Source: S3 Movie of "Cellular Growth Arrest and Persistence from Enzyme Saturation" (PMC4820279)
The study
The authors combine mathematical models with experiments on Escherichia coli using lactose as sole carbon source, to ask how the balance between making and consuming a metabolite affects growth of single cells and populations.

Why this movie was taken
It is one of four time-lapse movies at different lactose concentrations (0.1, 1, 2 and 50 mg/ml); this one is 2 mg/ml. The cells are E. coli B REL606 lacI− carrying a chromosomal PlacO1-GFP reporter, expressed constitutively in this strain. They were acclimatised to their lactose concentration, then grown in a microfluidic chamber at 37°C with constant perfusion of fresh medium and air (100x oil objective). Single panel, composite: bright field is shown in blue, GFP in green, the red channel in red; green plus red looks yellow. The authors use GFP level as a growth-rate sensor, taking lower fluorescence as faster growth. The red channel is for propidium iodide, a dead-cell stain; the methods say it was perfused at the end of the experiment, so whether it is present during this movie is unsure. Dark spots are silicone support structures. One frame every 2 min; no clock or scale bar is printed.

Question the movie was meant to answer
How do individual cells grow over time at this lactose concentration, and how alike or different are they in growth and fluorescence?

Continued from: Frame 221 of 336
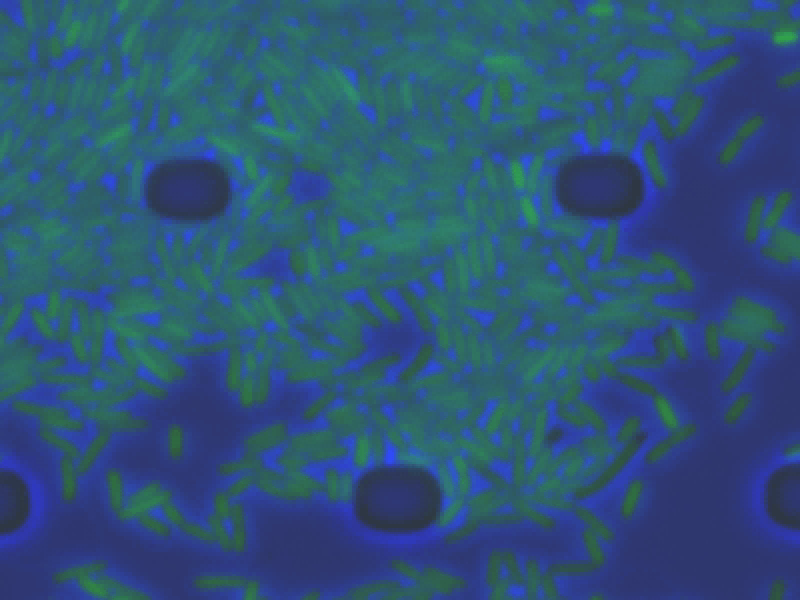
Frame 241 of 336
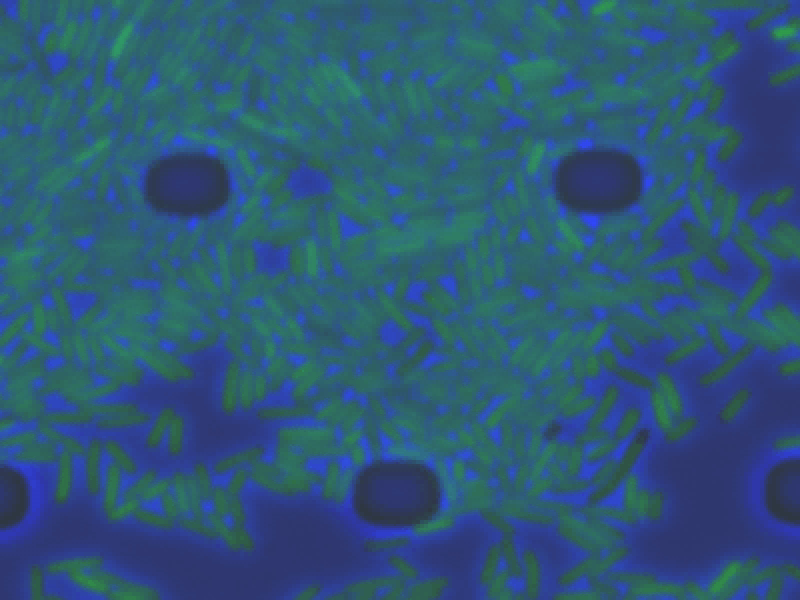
The upper colony passes the right pillar and joins the free cells beyond it, but mainly in jumps. A shelf of rods above the pillar pushes outward within about 14 minutes and holds. Then, within about four minutes, part of the shelf breaks away, and its rods slide as a parallel raft into the open space beside the pillar. The colony would need hours to grow that many cells at its recent rates, so crowding pressure or flow has released cells already made. The long-followed isolated rod is displaced early, ending its growth record.

The central pocket above the lower group instead shrinks gradually, which fits slow elongation of surrounding cells better.

The two brighter end-to-end rods part within about 14 minutes, one staying beside the pillar while the other slides beneath it. The pillar probably splits the stream of moving cells, so even likely sisters are separated. The lower rod looks dimmer, but overlap may contribute. The far-right bright cell still barely elongates, and the two GFP-poor cells persist.

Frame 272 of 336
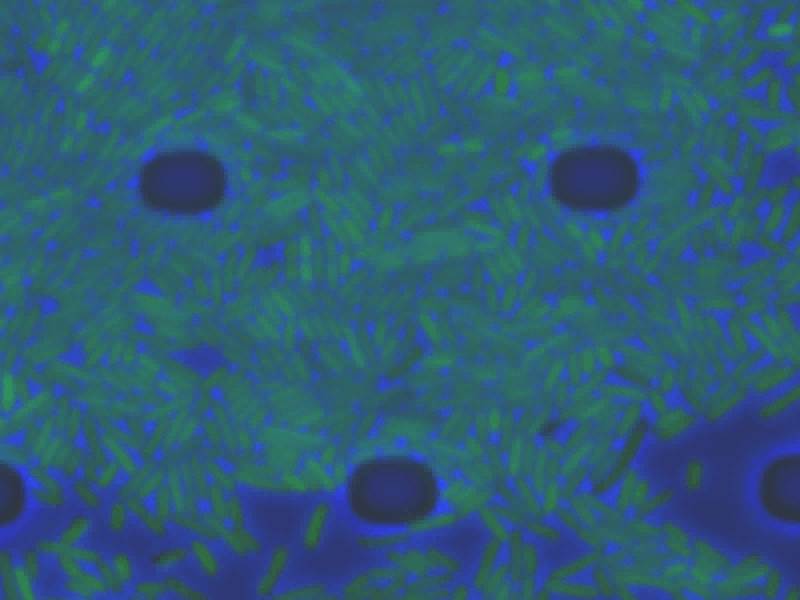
The crowded colony is closing nearly all of its remaining space, and some of its brighter cells are clearly still cycling. The two brighter likely sisters by the right pillar each become two shorter rods, the upper within about 32 minutes and the lower over a similar time, despite lying on opposite sides of it. Similar cell-cycle timing inherited from a recent shared division could explain this. A long bright rod in the upper-left crowd also splits. Raised GFP here therefore need not mean arrest; it may reflect higher expression or only moderately slower growth. The far-right bright cell still barely elongates.

The bay left of the lower pillar shrinks to a pocket within about 32 minutes, then changes slowly. The gaps beyond the right pillar also narrow over most of the hour, as expected if elongating rods push neighbours inward, with arrivals probably helping. Perfusion still moves loose rods along the open lower channel. The two GFP-poor cells persist, and the packed interior does not obviously brighten, though overlap could hide individual slowing.

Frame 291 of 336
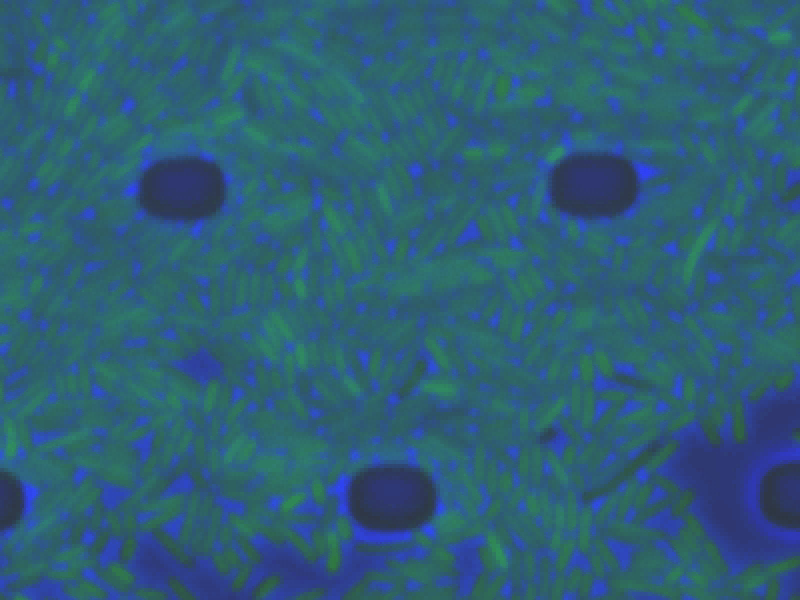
The crowded colony is now spilling into its last outlet, the lower flow channel, probably because elongating rods inside find almost no space elsewhere. Over 38 minutes, cells fill the gap beside the lower-left pillar within about 18 minutes, then take most of the bay left of the lower pillar. This stepwise but continuous advance fits growth pressure, though so many new rods must include cells shifted from behind. Small gaps beyond the right pillar also close, while the enclosed left pocket shrinks only slightly, so rods wedged around it may be bearing the load.

At the edge of the remaining right-hand space, the long rod that carries the oldest GFP-poor cell at its end turns and straightens. Its length regains roughly what it had two and a half hours earlier, so unbending or tilt explains the change better than growth. Its own GFP has hardly fallen; it looks dim because stacked neighbours add haze around it. A second rod nearby, formerly in the chain at the lower group's edge, stands out the same way. The far-right bright cell and a squat bright cell above the right pillar scarcely elongate. Still, crowding has not clearly raised GFP across the colony.

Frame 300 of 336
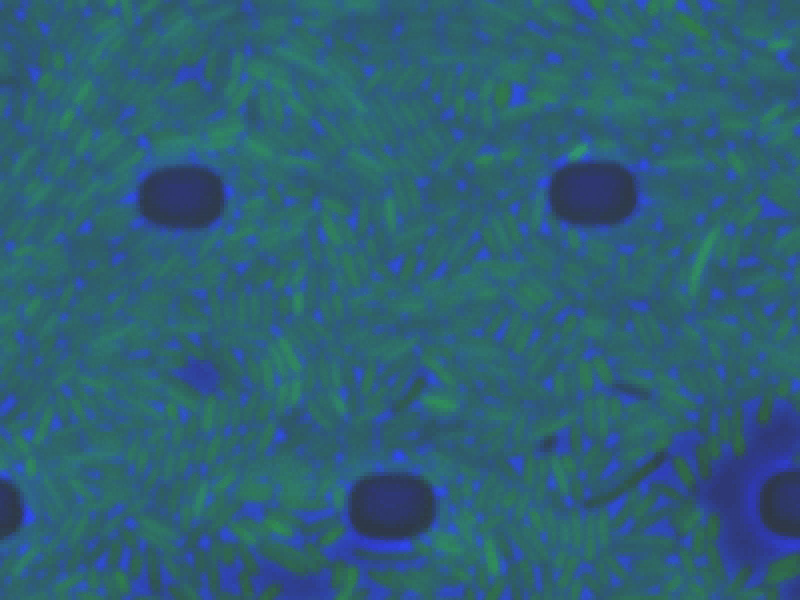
One cell in the crowd probably loses its envelope now. A rod among the lower-right cells, once part of the chain there, had kept an ordinary dim GFP level for hours; within a single two-minute step early in this interval it drops nearly to the surrounding haze and stays there. Dilution or reduced expression could not act that fast, so its GFP has probably leaked out, though no dye is present to confirm death. Its neighbours are unaffected.

The rest of the colony keeps pressing into its last open space, and modest growth may be enough. At a two-to-three-hour doubling, 18 minutes adds only about 7 to 11% per cell, but those gains add up across many rods, so the edge can move much further than any one cell elongates. The right-hand margin creeps toward its pillar by roughly a cell length. Above the lower channel, rods fill gaps beside the lower-left pillar, then many turn into an upright, parallel array below the enclosed pocket, with displaced cells supplying much of the infill. The pocket barely shrinks, so its surrounding rods may be jammed.

The long GFP-dim rod shows no further lengthening, so it is probably not growing. The squat bright cell stays unchanged. Crowding still does not raise GFP visibly, though stable GFP would respond slowly.

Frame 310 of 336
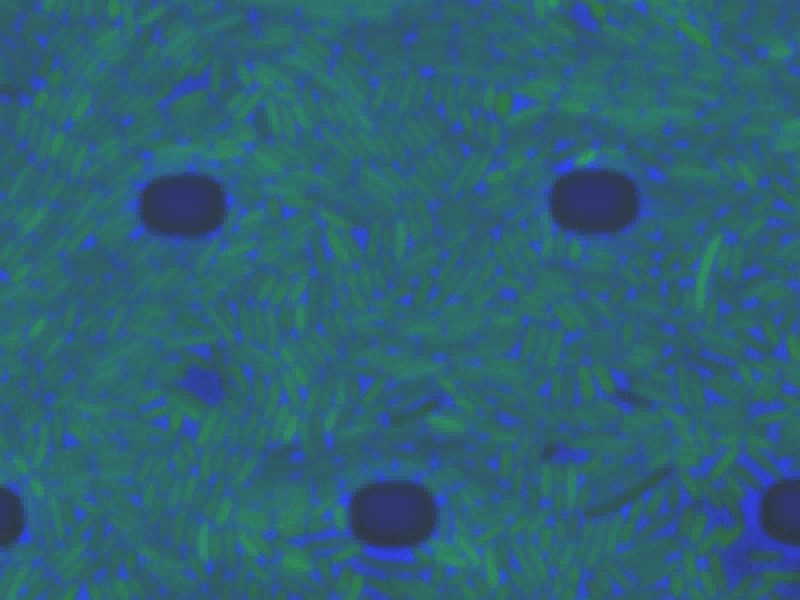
The colony is closing its last visible outlets, and growth alone could now supply the cells. At a two-to-three-hour doubling, 20 minutes would add roughly 8 to 12% to the packed mass, while the space filled is probably only a few percent of the field, so the surplus must leave the view or overlap in depth. The advance is still stepwise. Rods take the area above the right-hand pillar within about four minutes, line up in parallel, then fan out until they reach its near side. The open patch left of the lower pillar also fills, mostly in the first half. Pressure probably builds until a jammed patch yields, with flow perhaps assisting.

The long GFP-dim rod keeps its length while neighbours rearrange around it, supporting its place with the inert cells. A GFP-poor rod above the lower pillar turns, probably pushed passively. The enclosed pocket persists, and crowding still brings no clear colony-wide rise in GFP.

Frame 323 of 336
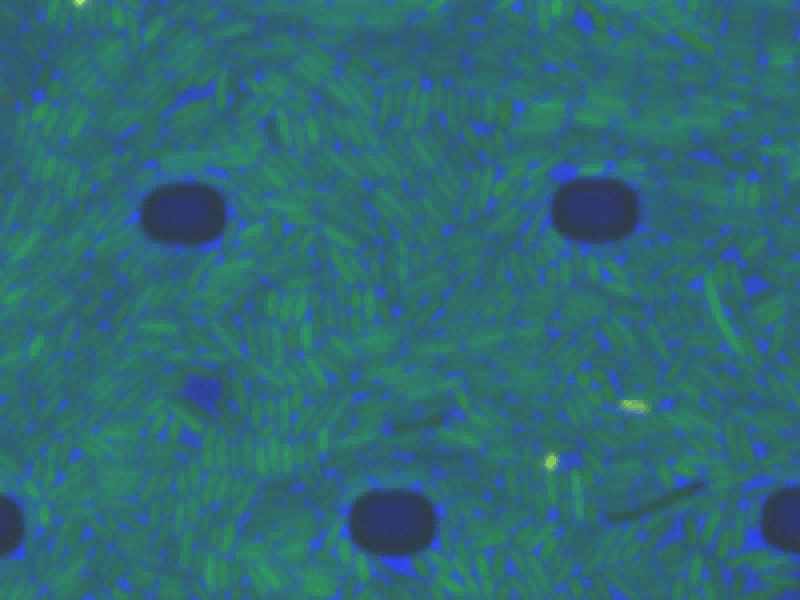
Membrane failure in a few cells is now exposed, probably by the end-of-experiment propidium iodide reaching the chamber. Two GFP-poor cells in the lower-right crowd take up the dye together within about four minutes: the short one uncovered more than four hours ago, and the rod that lost its GFP abruptly about an hour ago. Their envelopes had probably failed by then, and the dye can now bind their nucleic acid, with its emission spilling into the GFP channel. A third positive cell lies at the upper edge, and another at the left edge stains faintly.

Nearly all other cells, including the squat and curved bright ones, exclude the dye, so crowding and high GFP mostly do not mean dead. The oldest GFP-poor cell, at the tip of the long dim rod, also stays unstained, as does that rod. The rod keeps a GFP level like that of dim free cells, so it may be intact but not growing; its dark tip, empty of GFP since the first hour, may by now have lost its nucleic acid too.

Beforehand, packed rods fill most of the remaining space beside the lower-right pillar and swing the curved bright cell around. As the dye arrives, these movements begin to slow and the whole field starts to brighten in the GFP channel.

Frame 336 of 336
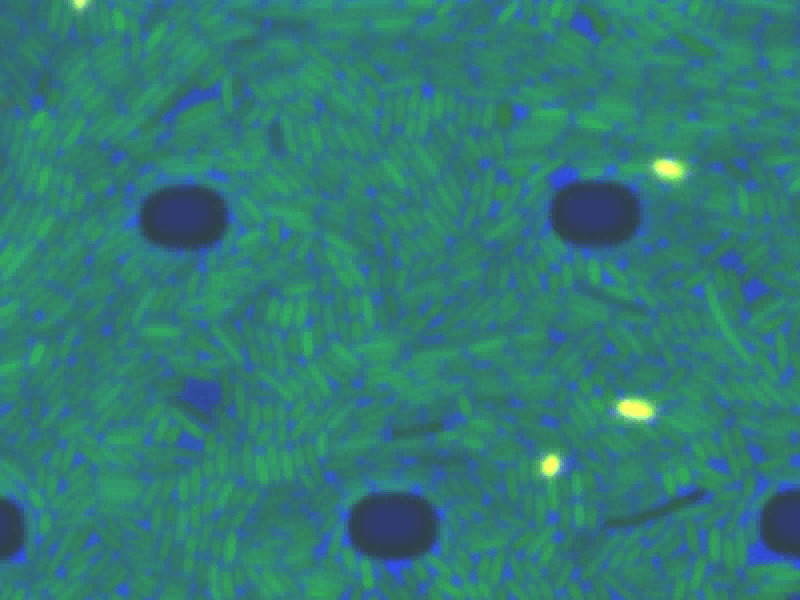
Propidium iodide is loading the cells with failed membranes, while almost the whole crowd still excludes it. The two lower-right dead cells become intensely stained within about four minutes. A cell right of the right-hand pillar turns positive a few minutes after them and takes about 12 minutes to reach full brightness. It had not been GFP-poor, so its envelope probably failed only recently. The long dim rod and its GFP-poor tip stay unstained close to stained cells, making incomplete dye entry less likely.

The packed rods come almost to rest: movement falls to about a quarter of its earlier level within 20 minutes of the dye's arrival. Jamming is a poor explanation, because the sheet was just as full and still shuffling beforehand. The change of medium or flow probably stopped growth; in another bacterium, a high dose of this dye slows growth and faintly stains intact cells (PMC5007472).

The GFP-channel signal of the crowd rises by about a quarter in 26 minutes. Halting dilution at a two-to-three-hour doubling would give only 10 to 15%, so dye emission or an effect of the new medium on GFP probably adds to it; the pillars brighten slightly too.

Overall, this lactose level supports slow, uneven growth with few detected deaths; GFP tracks growth only loosely.

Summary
Lactose enters these cells through LacY, and LacZ splits it into the sugars that fuel growth. Without LacI, lac and GFP expression are constitutive, so a stable GFP should fall mainly by growth dilution. Over about 11 hours, scattered rods became a packed sheet. In the first hour and a half many isolated rods grew little while flow rearranged and removed cells; one lineage then sped up from a doubling near five hours to about two. Separating sisters were released as hinged pairs. By about 4.6 hours the upper colony was pushing around the pillars, and free cells mostly doubled in two to three hours, some slower. By 9 hours about nine tenths of the field was occupied, through growth plus cells shifted or carried in, sometimes as whole rafts. From about 10.7 hours a few cells became brightly stained, probably by propidium iodide; almost all others excluded it. As the dye arrived, movement fell to about a quarter and the GFP-channel signal rose faster than halted dilution can explain, so the change of medium probably affected both.

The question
The movie answers this partly. Cells at 2 mg/ml grow slowly but sustain division, and most have similar, modest GFP (frames 1, 54). Growth differs between neighbours sharing medium: one rod gained about a quarter in 24 minutes, others almost nothing (frames 10–43). The brightest cells barely elongated over hours (frames 1–162), supporting GFP as a growth sensor. However, some dim cells stalled for over an hour before resuming, and moderately bright cells divided (frames 102, 272), so the link is loose. Crowding, overlap and flow hide most late lineages, and haze from stacked cells makes late GFP levels unreliable. Few deaths were detected (frames 323–336). Lactose dependence cannot be judged from this movie alone.

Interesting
1. One rod kept ordinary dim GFP for hours, lost it within about two minutes at 9.7 hours, and took up dye an hour later (frames 291–323). I am confident of the loss, and fairly confident that it marks envelope failure. Abrupt GFP loss might therefore time deaths in a movie stained only at its end. Continuous low-dose propidium iodide, which did not slow E. coli growth in another device (PMC5007472), would test this and show whether lactose uptake or crowding precedes failure.

2. A small cell at the end of a long rod lost its GFP at about 45 minutes and never took up dye, although stained cells lay nearby. It may be a ghost without DNA, or an intact cell without GFP; I am unsure which. A permeable DNA stain would separate these. The rod itself kept its GFP but hardly changed length over its last four and a half hours, so a membrane-potential dye would show whether it is dormant.

3. The bright long cell barely elongated for over five hours while neighbours sharing its medium divided. It could be dormant, division-damaged or metabolically imbalanced. The arrest is fairly secure; its cause is a guess. ATP, pH or stress reporters, plus a shift to glucose, would show whether such cells recover.

